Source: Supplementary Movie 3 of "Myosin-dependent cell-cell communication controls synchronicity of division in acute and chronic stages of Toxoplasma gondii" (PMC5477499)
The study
The authors examine the myosin motors of the intracellular parasite Toxoplasma gondii, using knockouts, and ask what they do in tachyzoites (the fast-dividing stage) growing together inside a vacuole in a host cell.

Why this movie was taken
It is a FRAP (fluorescence recovery after photobleaching) test on two type I (RHΔKU80-derived) knockout strains, transiently transfected with soluble GFP (green, fills the parasite) and filmed about 24 h later. Left panel: MyoI-KO; right panel: MyoJ-KO. In the opening frame the area chosen for bleaching is outlined in red (S1:1 or 1); the other numbered marks are areas where fluorescence was measured. Methods for the FRAP series: three images, two bleaches with the 488 nm laser at full power, then images every 5 or 10 s for 3–15 min. The printed clock reads 03:00 in the last frame (apparently min:s); the opening frame carries no clock. Playback is 2 frames per second. No scale bar is visible in the frames shown.

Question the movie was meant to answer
After one parasite is bleached, what happens over time to the GFP signal in it and in the other parasites of the same vacuole?

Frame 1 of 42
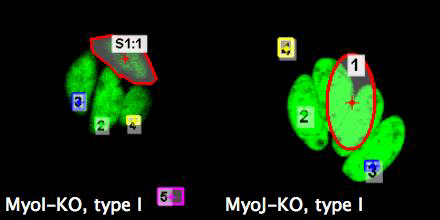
Each cluster is a clone of *Toxoplasma* tachyzoites inside a parasitophorous vacuole, the compartment in which they multiply within the host cell. Each mother builds two daughters internally (endodyogeny). In wild-type vacuoles, other work shows that siblings stay joined at their basal poles through the residual body, a cytoplasmic bridge that lets soluble proteins move between them and is linked to synchronous division. MyoI and MyoJ act at this basal, actin-dependent region, so losing either motor could break the bridge. Bleaching tests this: an open connection should refill the target from its siblings, drawing down their GFP, while a sealed parasite should stay dark and leave its neighbours bright.

Before recovery can be judged, both knockouts hold GFP throughout their cytoplasm, with small dark patches in the MyoJ-KO cells that are probably organelles excluding it. Shared fluorescence does not prove connection, since daughters inherit GFP from a transfected founder. About four MyoI-KO parasites are visible, and the outlined one looks dimmer than its siblings, perhaps from focus, expression or the overlay. The MyoJ-KO target is still bright, consistent with a prebleach state, but its outline covers parts of at least two parasites, so bleaching there may not be confined to one cell. The bridges themselves are not resolved.

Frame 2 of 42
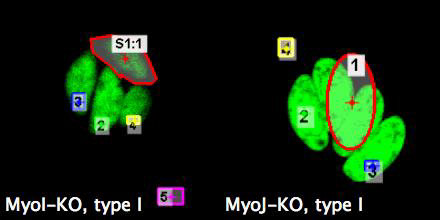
The MyoJ-KO vacuole shows no clear change: it is still at baseline, and no drop in GFP marks a bleach. Its parasites keep their brightness, outlines and positions, so ordinary imaging is not visibly draining their GFP over this step. The dark patches that exclude GFP change only slightly in texture, which could be small organelle movements or a slight focus shift. The MyoI-KO picture is identical to the opening one, probably the same image held, so it says nothing new about whether those siblings are stable or whether the dim outlined parasite is gaining or losing GFP.

This steady state cannot tell sealed parasites from connected ones. If siblings already hold similar GFP concentrations, molecules could cross an open bridge equally in both directions with no net change. Bleaching is needed to create the imbalance that would reveal such exchange.

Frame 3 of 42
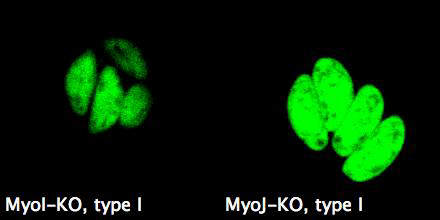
Both vacuoles still appear to be at prebleach baseline. All four MyoJ-KO parasites remain full of GFP, including the two crossed by the bleach outline, so neither has visibly lost its pool. Their signal is near the display maximum, which could hide small later losses from siblings.

With the overlay gone, the MyoI-KO target holds less GFP signal than its three siblings, so the overlay alone did not cause the dimness noted earlier. It may lie partly out of focus or hold less GFP. If its concentration really is lower, that hints at poor exchange, since a freely open bridge should even out a soluble protein. An early bleach cannot be excluded from this frame alone.

A dark gap separates this target from its siblings, but a thin basal bridge could lie outside the focal plane. The MyoJ-KO cells lie closely side by side, and contact does not show that their cytoplasms are continuous.

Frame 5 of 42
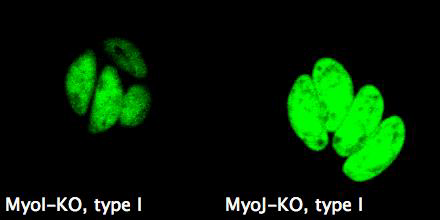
Neither vacuole has visibly redistributed its GFP: the MyoJ-KO parasites all stay full, including those crossed by the bleach outline, so the MyoJ-KO test has not yet begun. The methods describe three images before the bleach, so these movie frames may not match the recorded images one for one.

In the MyoI-KO vacuole, the target remains the dimmest sibling. It looks slightly fainter, but its neighbours also fluctuate, so this is no clear loss. It is not gaining GFP from them either, which fits weak exchange if its concentration is truly lower; a focal difference would look the same.

The larger dark patches in the MyoJ-KO cells hold their places while the finer mottling changes. The patches are therefore probably real organelles or vesicles that exclude soluble GFP, and much of the fine texture is probably imaging noise rather than the organelle movement suggested earlier.

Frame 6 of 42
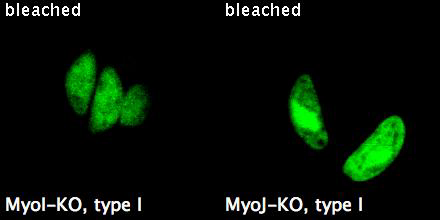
The bleach has now created the imbalance the test needs. The MyoI-KO target has lost its visible GFP while its three siblings keep most of theirs; the smallest loses the most, about 30% against 20%, but one frame cannot separate leakage from stray bleaching or flicker. The target's earlier dimness was therefore a prebleach state. In the MyoJ-KO vacuole the two middle parasites go dark. They are presumably still there, with their fluorophore destroyed.

The outer MyoJ-KO parasites are partly depleted, the one with a small dark organelle at one end strongly. Each keeps a brighter central compartment, probably the nucleus, previously hidden by display saturation. Soluble GFP mixes quickly through cytoplasm but crosses nuclear pores more slowly, so losing cytoplasmic GFP at one place could drain the cytoplasm while sparing nuclear GFP. The drawn outline does not reach the strongly depleted parasite and only grazes the other. Their loss therefore came either from stray bleaching light beyond the outline or from GFP passing into a bleached sibling while the laser was on. These look alike here, so the depletion is not evidence of connection. Refilling of the dark parasites is the informative test.

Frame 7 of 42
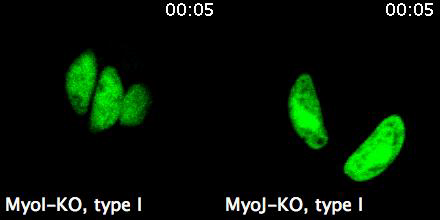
The strongly depleted MyoJ-KO parasite begins to even out GFP within itself, on top of a general rebound, with no visible transfer between siblings. At 5 s on the clock its cytoplasm brightens by nearly 30% at both ends and contrasts less with its bright central compartment; the other outer parasite brightens too. Most of this cannot be redistribution, because the cell's total signal rises by almost a fifth and the MyoI-KO siblings brighten by 12 to 17% at the same step. Some GFP recovering from a reversible dark state, or a dimmer first image, would explain the shared part. The extra gain in the cytoplasm fits nuclear GFP leaking through pores, which a protein this small can do over seconds. A free cytoplasmic gradient should flatten within about a second in so small a cell, so the compartment's persistence supports it being the nucleus, although its saturated signal hides any matching loss.

The two bleached MyoJ-KO parasites stay dark, so they are not plausible sources for this gain. The MyoI-KO target also stays dark, and its siblings show no progressive loss. This fits sealed parasites in both knockouts, but 5 s cannot rule out slow exchange through a narrow bridge.

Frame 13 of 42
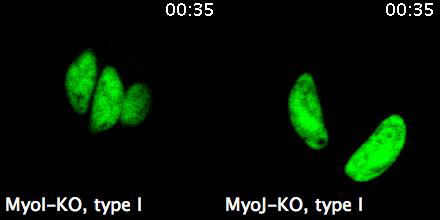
The outer MyoJ-KO parasites keep evening out GFP within themselves, while neither knockout visibly passes any to its bleached siblings. In the strongly depleted parasite, the central compartment fades and its border softens as the surrounding cytoplasm slowly brightens, giving the matching loss that saturation hid earlier. This supports nuclear GFP leaking into the cytoplasm over tens of seconds; recovery from a reversible dark state alone would not drain that compartment. The other outer parasite loses contrast too. A small dark spot near one end of the depleted parasite stays empty, as expected of a membrane-bound organelle that excludes GFP.

After 35 s, the two bleached MyoJ-KO parasites and the MyoI-KO target remain dark, although GFP is clearly mobile inside neighbouring cells. The smallest MyoI-KO sibling stays dim without falling steadily, which argues against continuing leakage. Both knockouts therefore look increasingly sealed, though very slow exchange remains possible.

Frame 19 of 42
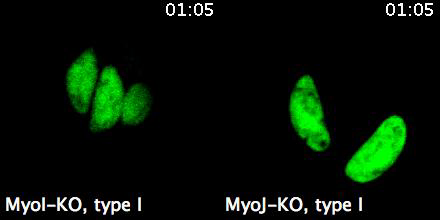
The strongly depleted MyoJ-KO parasite changes its profile while its bleached siblings still receive no visible GFP. From about 55 s a notch appears beside the end carrying the dark organelle, and by 65 s an opposing dent gives a waist that sets off a rounded lobe. GFP fills both sides of the waist, so the cytoplasm has not visibly been cut. At 65 s a thin dark line also crosses the cell near its opposite end. The parasite may be bending or twisting within the vacuole, or tilting through the focal plane; GFP-excluding organelles lying against the cell edge could make the same notches without any bend. Division is unlikely, because endodyogeny builds daughters inside the mother over hours. These changes also complicate reading the parasite's nucleus-to-cytoplasm contrast, which holds nearly steady from 35 s.

All bleached parasites in both knockouts remain dark. Two MyoI-KO siblings dim only slightly and the smallest by about 10%, without any matching gain in the target; imaging or focus could account for that. Another 30 s without refilling strengthens the case for sealed parasites.

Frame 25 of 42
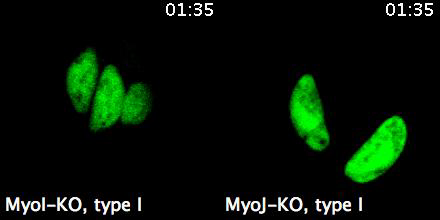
The notched MyoJ-KO parasite keeps its uneven outline: the waist eases at 70 to 75 s, then the notch deepens again from 80 s and is still there at 95 s, beside the lobe. A small dark spot sits in the notch around 85 s, and a dark band near the opposite end becomes clearest at 75 to 80 s and fades by 95 s. Features that come and go at both ends within seconds do not look like cutting or division. They fit tilt or twisting through the focal plane, or GFP-excluding organelles passing along the cell edge, and a simple bend explains them less well.

Its central compartment still outshines the cytoplasm. The contrast stays nearly level until about 80 s, so nuclear exchange may be near its plateau: GFP can look richer in a nucleus than in cytoplasm crowded with organelles that exclude it. The slight further drop by 95 s comes as the outline changes, so tilt could cause it.

Small dark spots become clearer in two MyoI-KO siblings, probably organelles drifting into focus. All bleached parasites remain dark at 95 s, and their siblings show no matching loss, so any exchange in either knockout must be very slow.

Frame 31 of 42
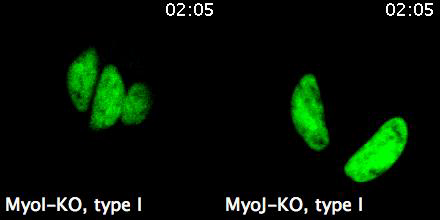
The depleted MyoJ-KO parasite regains a smooth outline beside its lobe, and no bleached sibling visibly refills in either knockout. The notch shallows from 100 s, is gone by 110 s and does not return, so the change was fully reversible, which argues against lasting laser damage. The central compartment loses its sharp border over the same seconds. Its signal comes to match the far end more closely, but it stands out more against the lobe, which dims. Leakage from the nucleus should brighten the cytoplasm at both ends, so this lopsided shift points to the parasite turning or tilting, and the plateau suggested earlier still holds.

In the other outer parasite, GFP-excluding patches sharpen near both ends, the one at its rounded end persisting. These are probably organelles or vesicles moving into focus, since GFP does not fall across the cell.

The MyoI-KO siblings keep their GFP apart from flicker and a few percent of slow dimming in one of them, which the target does not gain. At 125 s, about two minutes without visible transfer leaves only very slow exchange possible, and no unbleached parasite is passing GFP to a bleached one.

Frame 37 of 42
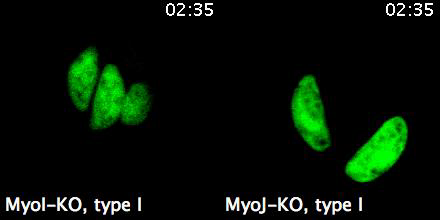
GFP stays where it is: at 155 s no bleached parasite in either knockout has visibly refilled, and the siblings show no matching loss. Both unbleached MyoJ-KO parasites dim together by 7 to 9% at 140 s and then regain much of it, which fits a focus shift rather than GFP leaving. Thirty more seconds without transfer further tightens the limit on exchange.

Within the strongly depleted MyoJ-KO parasite, the central compartment still outshines the cytoplasm and its contrast does not fall further. Nuclear and cytoplasmic GFP may therefore be near a steady partition.

The same parasite reveals two or three small round spots beside this compartment, clearest at 150 s, while the spot near its end stays put. In the other outer parasite, the curved dark patch at the rounded end gives way to a compact spot. These are probably vacuoles or other membrane-bound organelles that exclude GFP, moving within the cell or through the focal plane. The cytoplasm therefore still looks organised and mobile inside, though closed to its siblings.

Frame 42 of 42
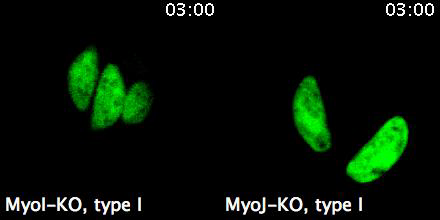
The unbleached parasites in both knockouts end the test as separate GFP pools: at 3 min every bleached cell is still dark, at under 2% of its prebleach signal. Two MyoI-KO siblings have dimmed by roughly a tenth since the first seconds, but a transfer of that size would have lit the target visibly, so imaging loss or focus is more likely. GFP stays mobile within a cell, so the barrier lies between cells. The two bleached MyoJ-KO parasites could still be joined to each other, since neither has GFP to pass on.

The movie has no wild-type control, but in the study's companion recording of the parental strain a bleached parasite regains about half its siblings' signal by 35 s and matches them before 2 min, while its siblings dim. Bleaching does not itself close the bridge there, so closure by laser damage is an unlikely cause here. The outcome fits MyoI and MyoJ each being needed to form or keep an open basal bridge. Other work places MyoI at the residual body and has MyoJ constrict the basal pole (PMC6372287), so they may act differently. A bridge that persists but is blocked would look the same.

The depleted MyoJ-KO parasite keeps its brighter central compartment, consistent with a steady nuclear partition.

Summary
Toxoplasma* tachyzoites in one vacuole are clonal siblings. In wild type, other work shows them joined at their basal poles by a cytoplasmic bridge that passes soluble protein (PMC5375643, PMC6372287). Here each parasite holds soluble GFP, so bleaching tests whether siblings can refill it. Both knockouts are unbleached through frame 5. At frame 6 the MyoI-KO target and the two middle MyoJ-KO parasites go dark. The outer MyoJ-KO parasites are partly depleted, one strongly although the outline does not reach it, so stray bleaching light is likely and loss into bleached siblings during the bleach is not excluded. At 5 s all remaining parasites brighten, in both panels, which is mostly not transfer. From 5 to 35 s the strongly depleted parasite's cytoplasm brightens slightly as its bright central compartment, probably the nucleus, fades and the total stays level, so GFP moves within the cell. Between about 55 and 105 s a notch near one end comes and goes, with a passing dark band near the other end. From 5 s to 3 min no bleached parasite visibly refills. Some siblings dim by roughly a tenth, with no gain in the targets. The parasites therefore behave as closed pools, except that the two bleached MyoJ-KO cells could still be joined to each other.

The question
The bleached parasites do not visibly regain GFP in either knockout, staying under 2% of their prebleach signal, and their unbleached siblings keep most of theirs through 3 min. The movie answers this clearly at the level of visible signal: compare frame 5 (prebleach) with frames 6, 13, 25 and 42. MyoI-KO is the cleaner test, with one target and three bright siblings. MyoJ-KO is less clean because two cells were bleached, the outer two were partly depleted, and display saturation could hide small losses. No wild-type control appears here, but in the study's companion recording a bleached parental-strain parasite reaches about half its siblings' signal by 35 s and matches them before 2 min, and a wholly bleached vacuole stays dark, so recovery there comes from siblings and the bleach does not itself seal the cells. Why exchange is absent is only partly answered. The result fits each motor being needed to form or keep an open bridge, but no bridge is resolved.

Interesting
First, the MyoI-KO target holds about half its siblings' signal before the bleach (frames 3 and 5), whereas the parental-strain target in the companion recording matches its siblings. Unequal GFP would suggest the cells were already isolated. I am unsure, because it may lie out of focus. Prebleach z-stacks with a membrane marker, comparing sibling variation in knockout and wild type, would test this.

Second, the central compartment of the depleted MyoJ-KO parasite stays brighter than its cytoplasm to 3 min. Slow nuclear export followed by a steady partition is likely, with moderate confidence. A nuclear marker, unsaturated imaging and bleaching only the nucleus or only the cytoplasm would test it.

Third, that parasite's notch and the dark band near its opposite end appear and vanish within about 50 s. They could be bending or twisting, a tilt, or GFP-excluding organelles such as the mitochondrion passing along the cell edge. My confidence is low. Fast 3D imaging of cortical and mitochondrial markers in unbleached vacuoles, with and without an actin inhibitor, would help.

